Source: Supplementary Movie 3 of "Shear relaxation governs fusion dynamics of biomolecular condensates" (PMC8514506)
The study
The authors make droplets in vitro by mixing two oppositely charged macromolecules, and use optically trapped polystyrene beads to measure viscous and elastic moduli and interfacial tension. There are no cells; four droplet types are compared.

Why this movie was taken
It illustrates a second way of probing interfacial tension, used to check values obtained by stretching droplets between two beads. The droplet is polylysine plus heparin (pK:H; in the methods, 100 µM each, 1.0 M KCl, 50 g/L Ficoll70, room temperature), settled on a coverslip. A carboxylate-coated bead, 2 µm in diameter, is held by an optical trap inside the droplet near its top, then pulled sideways at a constant low speed (0.1 µm/s in the methods) while the trapping force is recorded. Single brightfield view, no fluorescent marker; the trapped bead is the white spot with a dark rim. Playback is eight times the recording speed; no clock is printed. Scale bar 5 µm.

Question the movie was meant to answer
How do the droplet and its surface respond as a trapped bead is pulled against the surface from inside?

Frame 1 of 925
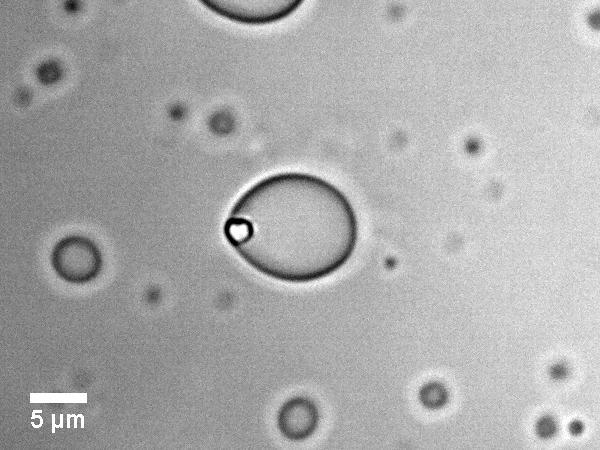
The droplet is a complex coacervate: cationic polylysine and anionic heparin pair through many weak, reversible charge contacts and release counterions, condensing into a polymer-rich liquid. At 1 M KCl, salt screens much of that pairing, so chains should exchange partners readily; Ficoll crowds the surrounding dilute phase. Chains at the boundary lose favourable contacts, so extra surface costs energy. This interfacial tension normally rounds a droplet, as in its smaller neighbours, whose outlines are circular. The trapped bead tests that cost: for it to leave, the interface must either stretch around it or let it through, and the trap records the resisting force. At 0.1 µm/s viscous drag should be small, leaving mainly capillary resistance.

The droplet is already under load. The bead sits at one end, and the condensate draws into a blunt point around it, with nearly straight flanks and a rounded far side, about 11.5 µm long by 9.5 µm wide. The interface appears to wrap the bead's outer face, so the bead has not broken out; probably the carboxylate surface is wetted by the polylysine-rich phase. The far side probably stays put because the droplet adheres to the coverslip, but one frame cannot show whether the shape is steady or still stretching.

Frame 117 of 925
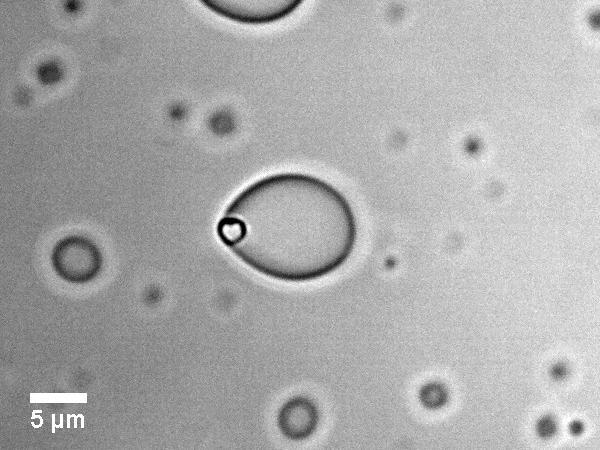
The droplet is still being stretched, and its surface is yielding smoothly rather than letting the bead through. The bead has advanced steadily by about 0.6 to 0.7 µm relative to the stationary neighbouring droplets, and the tip has gone with it. The droplet is now about 12 µm long while its width has barely fallen, and its flanks run into the bead at a slightly sharper angle.

Condensate probably flows toward the tip as polylysine and heparin swap partners, and chains from the interior supply the new interface. Tension along the tapering flanks then pulls back on the bead, and the trap must balance this, together with the internal Laplace pressure.

The far edge shifts by only about 0.1 µm, which supports anchorage to the coverslip: a free droplet would be towed along. The gradual shape change fits a capillary response, but without the force trace or a pause in pulling, viscous or elastic contributions cannot be excluded.

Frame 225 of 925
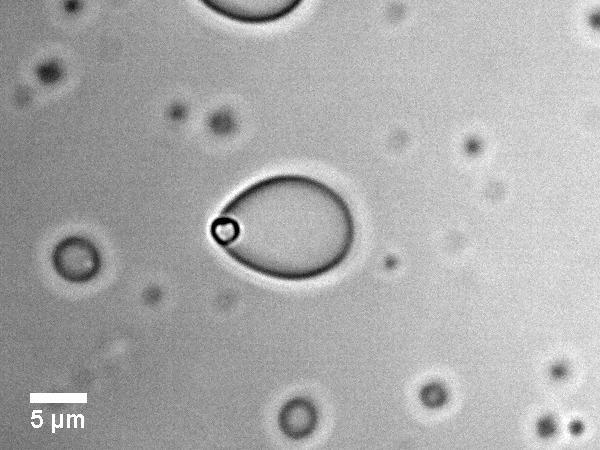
The droplet is still stretching as one continuous liquid body, and its surface keeps holding the bead in. The bead advances another 0.6 µm, at about the same or slightly higher rate per frame, with no jump that would suggest a slip or breakthrough. The droplet is now about 12.5 µm long, and its waist has narrowed by roughly 0.2 µm. That could be condensate being redistributed toward the tip at nearly constant volume, but untouched neighbouring droplets also lose nearly 0.1 µm of apparent diameter in this interval. Part of the narrowing is therefore probably slow focus drift, or slow shrinkage shared by all the droplets.

The flanks are straighter and now meet the bead closer to its midline, so the bead itself increasingly forms the tip. Probably only a thin layer of condensate covers its outer face, and interfacial tension along the flanks pulls it back more directly as they line up with the pulling axis.

The far edge creeps only about 0.1 µm toward the bead, so the base still appears anchored. The steady advance partly reflects the imposed trap motion, so it does not show how the resisting force is changing.

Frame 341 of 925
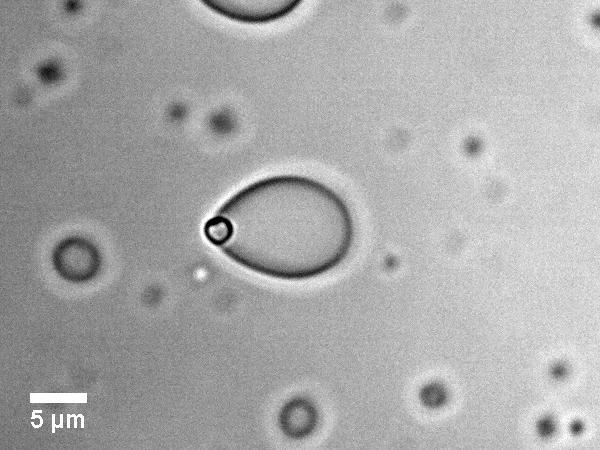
The droplet keeps extending under the trap, and its interface behaves like a soft spring: the interior can flow, but each added bit of surface costs energy that pulls the bead back. The bead moves out about another 0.6 µm without a jump or recoil, but its pace per frame has dropped by about 15%. If the trap moves at constant speed, the bead is falling further behind it, which would mean the resisting force is rising. The droplet reaches about 13 µm long and its far edge hardly shifts, so the body is still held, probably by the coverslip, while condensate feeds the taper. Its waist narrows by only about 0.1 µm, little more than the neighbouring droplets' outlines lose. If chains rearrange much faster than the bead moves, each shape is close to a capillary equilibrium, but the pull never pauses, so this remains untested.

The bead stands further proud of the flanks, yet the interface has not released it.

A small body, perhaps a suspended condensate droplet, drifts through the dilute phase to about 4 µm from the bead. It does not touch the stretched droplet, and diffusion or slow flow could explain its approach.

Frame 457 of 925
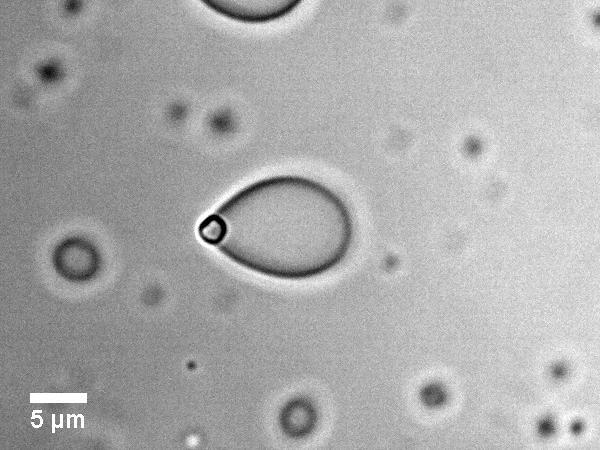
The droplet keeps paying out surface to follow the bead, and nearly all the shape change is now at the tip. The bead moves out another 0.5 µm or so without a jump, at a pace that has slowed again to about three quarters of its earlier value. If the trap speed is constant, the bead's lag and the capillary force on it are still growing. The far edge stays nearly put, and the waist narrows no more than the outlines of the untouched neighbours, so its change says little about stretching; the droplet is now about 13.5 µm long. Lengthening a slender taper takes little volume, so small flows of condensate from the body could supply it.

The visible flanks now meet the bead slightly behind its midline. Either a thin polylysine–heparin film still covers the outer face, or the contact line is starting to slide back over the bead; brightfield cannot resolve which. With no thin neck and no recoil, the bead remains held, and capillary tension probably pulls almost straight back on it.

The small body that had approached was gone early in this interval, and the droplet's shape showed no response, so it was probably a passing particle that left the focal plane.

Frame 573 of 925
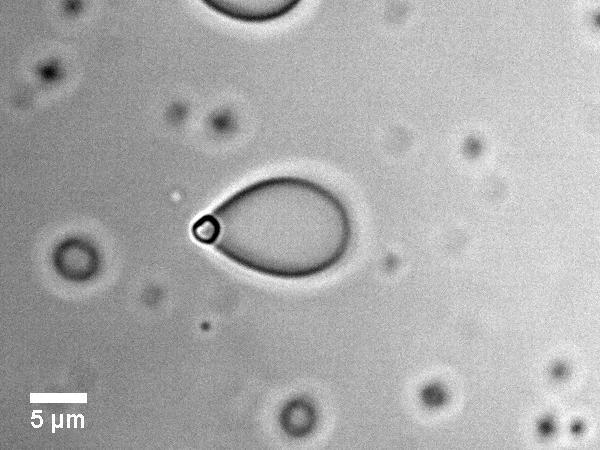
The droplet still answers the pull by stretching near the bead, while the rest of its body hardly yields. The bead advances another 0.6 µm, a little faster than in the last interval but still slower than early in the pull, and the droplet reaches nearly 14 µm. The far edge creeps by 0.1 µm and the waist narrows by a similar amount. Untouched neighbours lose about as much apparent diameter, so most of this slight narrowing need not come from stretching. An anchored body that slowly feeds condensate into the taper still explains the shape.

The flanks appear to join the bead a little farther behind its midline, although the blurred junction makes this tentative. If the condensate edge is retreating over the carboxylate surface, the capillary pull would act around a shrinking ring and could eventually weaken. If a thin film still covers the bead, surface is simply being added. Either way, no neck has pinched and the bead remains attached.

Small bodies in the surrounding dilute phase wander in and out of focus while neighbouring droplets stay put, consistent with a fluid surroundings and droplets held by the coverslip.

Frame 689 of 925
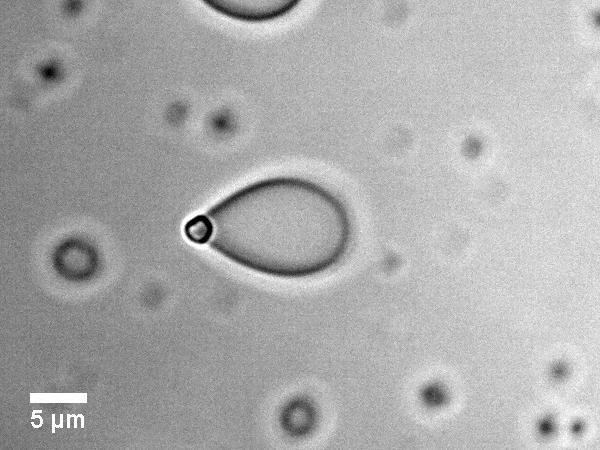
The droplet is still holding the bead by its rear while the interface stretches. The bead advances nearly 0.7 µm, about 15–20% faster than in the previous interval and back to its early pace, and the droplet is about 14.4 µm long. If the trap speed is constant, the bead has stopped falling further behind, so the resisting force may have levelled off even though the droplet keeps lengthening. The far edge hardly moves, and the waist loses under 0.2 µm, only slightly more than the neighbours' outlines. With no slip, thin neck or recoil, condensate probably still feeds the taper as fast as the trap draws it out.

The shape fits a liquid surface under tension. If pressure is uniform inside, the surface curves more tightly around the axis as the taper narrows, so its lengthwise curvature must fall. That would explain why the flanks run almost straight to the bead while the base stays rounded, although coverslip contact makes this approximate.

The flanks now meet the bead clearly behind its midline, so the condensate edge may be retreating over its surface, but an unresolved film could still wrap the front. A small body passes close beside the bead and disappears without visibly disturbing the droplet.

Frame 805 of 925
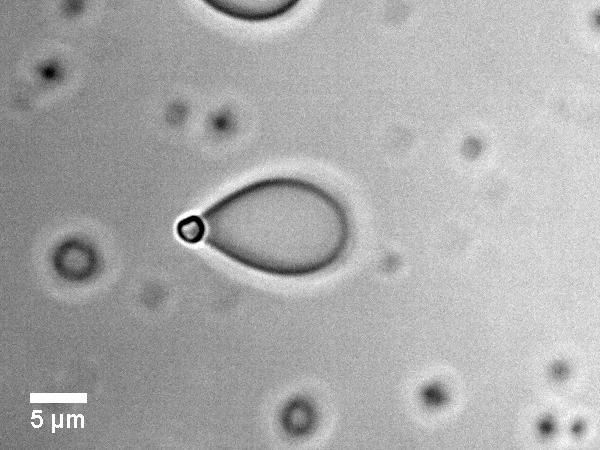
The droplet is still lengthening as a continuous liquid body, and its interface has neither released the bead nor collapsed into a thin neck. The bead moves out another 0.7 µm at the pace of the previous interval. The far edge barely shifts, so the droplet is now about 15 µm long.

Over the whole pull so far, length has risen by roughly 30% while the waist has apparently narrowed by about 10%, to around 8.5 µm. Much of that narrowing may not be stretching: untouched neighbours have lost 0.6 to 0.8 µm of apparent diameter over the same time, through slow focus drift or slow shrinkage. With the height also unseen, volume can be called only roughly constant. Polylysine and heparin are probably being rearranged within the droplet, but slow loss to the dilute phase cannot be excluded.

The flanks close in slightly behind the bead but stay nearly straight, and they remain almost a bead's width apart where they join it. That leaves a broad ring of interface to pull back on the bead, so capillary holding is still plausible. The unchanged pace also suggests the bead is not lagging much further behind the trap centre, although a stiff trap could hide a growing force.

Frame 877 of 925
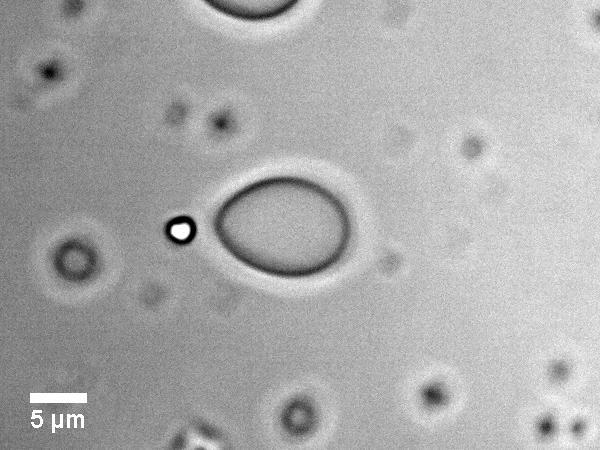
The droplet's interface has let go of the bead, and the liquid taper has collapsed back into the body. The bead crept outward at its usual pace while the droplet reached about 15.5 µm. Over roughly the last ten frames before release, the bead sped up to nearly twice that pace and the waist began to widen slightly, so the droplet's hold was probably already weakening, perhaps as the contact line slid or a neck thinned.

The release itself took no more than two frames: the bead jumped about 0.44 µm, some forty times its pulling pace, leaving a clear gap of nearly 2 µm. The jump means the droplet had been holding the bead behind the trap centre, and release let the trap pull it forward.

The condensate edge probably lost its grip on the bead's rear, or a short neck pinched off; the rupture itself is not resolved. No thread or daughter droplet remains, though a thin film on the bead could be invisible.

The droplet is now about 11.8 µm long and slightly wider, as expected if tension drives polylysine–heparin liquid back from the tip. It is still egg-shaped, so it is either still relaxing or held out of round by the coverslip.

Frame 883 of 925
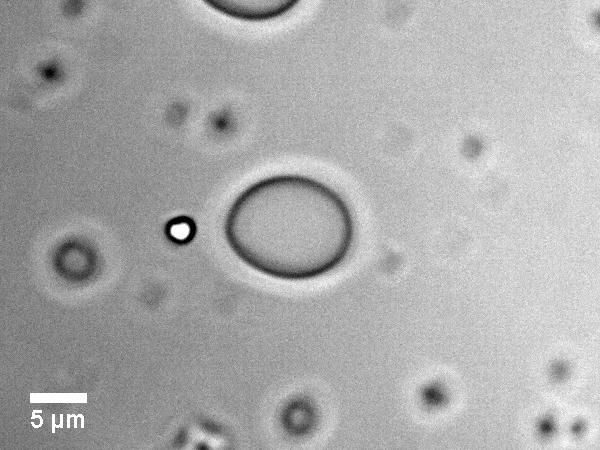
The droplet is relaxing toward a rounder shape as interfacial tension drives condensate from the former tip back into the body. The tip retreats about another 0.9 µm, most of it in the first two frames, then slows sharply as its curvature, and so the capillary drive, falls. Length drops from about 11.8 to 11.1 µm while the waist widens by roughly 0.3 µm and the far edge moves outward by about 0.2 µm, so liquid is being redistributed throughout the body. Part of the far edge's earlier creep was therefore reversible deformation. The visible edge may be the droplet's bulge rather than its contact line, so this does not show that the base itself slid.

Early in this recoil the tip moves tens of times faster per frame than the bead did during the pull. The condensate can therefore flow much faster than it was stretched, which supports the untested idea that each loaded shape was near capillary equilibrium. Viscosity probably limits the recoil, though a small elastic part cannot be excluded.

The freed bead does not follow the liquid; it creeps about 0.04 µm further outward, as expected if only the moving trap carries it, so no bridge appears to transmit appreciable force. The droplet remains slightly oval.

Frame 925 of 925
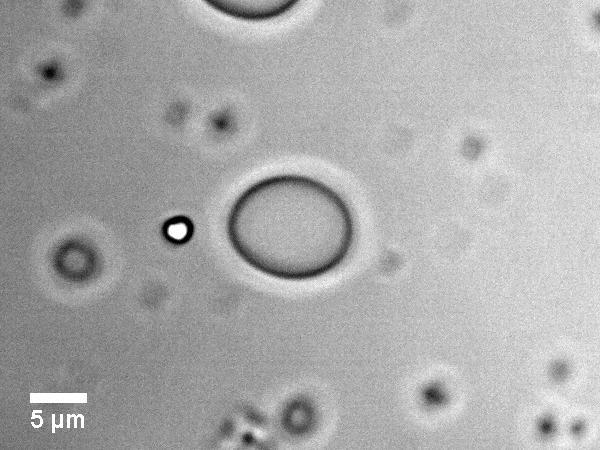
The droplet has almost finished relaxing: its tip retreats only about another 0.2 µm over 42 frames, most of it early, after 0.9 µm in the six frames before. The waist stays near 9.1 µm and the length settles near 10.9 µm, so the droplet remains oval, with its long axis along the pull. A free liquid drop should continue to a sphere. Probably the interface has rounded as far as its coverslip contact allows, with a pinned or slowly creeping contact line holding the footprint oval; slow elastic relaxation cannot be excluded, and the shape before the pull was never recorded.

The bead moves outward about 0.2 µm, now with nothing holding it, so its pace is that of the trap. That pace is close to the one it kept early and late while attached but faster than in the middle of the pull. If the trap speed was constant, the bead's lag, and so the resisting force, grew mainly in mid-pull and then levelled off before the jump at release revealed it.

Overall, the droplet stretched smoothly, held the bead until its interface let go, then recoiled quickly without visible fragments, consistent with a liquid whose interfacial tension resists slow pulling.

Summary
Polylysine and heparin form a condensed liquid held together by many reversible charge contacts. Making extra surface costs energy, so interfacial tension resists a bead pushed outward. No clock is printed. If the trap moved at 0.1 µm/s, the freed bead's pace gives roughly 0.06 s per frame, so the times here are estimates.

At frame 1 the droplet was already drawn to a blunt point around the bead. By frame 805 (about 46 s) it had lengthened smoothly from 11.5 to 15 µm. Its waist apparently narrowed from 9.5 to 8.5 µm, but untouched neighbours lost 0.6–0.8 µm of apparent diameter too, so much of that is probably focus drift or shared slow shrinkage. Condensate probably flowed into the taper, and coverslip adhesion probably held the base.

The interface released the bead between frames 875 and 877 (about 50 s), at a length near 15.5 µm. In about the ten frames before, the bead had sped up and the waist had begun to widen, so the hold was already weakening. The bead then jumped outward about 0.44 µm and the taper collapsed. The droplet shortened to 11.1 µm by frame 883 (about 0.3 s later), then settled near 10.9 by 9.1 µm by frame 925 (about 53 s), still oval.

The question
The movie answers this clearly for shape and only partly for mechanism. The droplet does not let the bead straight through. Its surface stretches with the bead into a taper (frames 1–875), holds it behind the trap centre, then lets go and recoils (frames 877–925). The jump shows the held bead lagged by roughly 0.4–0.5 µm; multiplied by trap stiffness, that would give the force just before release. The bead moved more slowly than the freed bead in mid-pull (frames 225–573) and at about the same pace from then until shortly before release. If the trap speed was constant, the resisting force rose mainly in mid-pull and then levelled off.

Smooth stretching, fast recoil and no visible fragments fit a liquid surface under tension. Without the force trace or a pause in pulling, the frames cannot give the tension or exclude smaller viscous and elastic contributions. The rupture itself is not resolved.

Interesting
1. The droplet stays about 20% longer than wide after release, while an unpulled settled pK:H droplet in Supplementary Movie 1 is round to within about 2%. The contact line may be pinned to the coverslip, or a slow elastic part may persist. I favour pinning, with moderate confidence. The far edge's unrecovered creep, about 0.4 µm, is no evidence for either, because the neighbours' edges retreat as much. Side-view or confocal imaging, a frame before loading, longer recording and a non-stick coverslip would test this.

2. The condensate's flanks seem to join the bead progressively farther behind its midline (frames 457–805), and no thread is visible after release. The liquid may dewet the bead, or a neck may pinch and leave a thin film. The weakening just before release fits either. Confidence is low. Fluorescent heparin, faster imaging and beads with different surface chemistry would separate these.

3. The bead's centre is bright at frame 1, dims gradually to a minimum near frame 680, recovers partly, and turns fully bright within two frames of release. The neighbours show no such sudden change, so focus drift cannot explain that last step. The stretched interface may have displaced the bead vertically, since the droplet sits on glass, or the interface crossing the bead may bend the light. Confidence is low. Three-dimensional bead tracking with calibrated focus would test it, and a vertical force would matter when calculating tension.

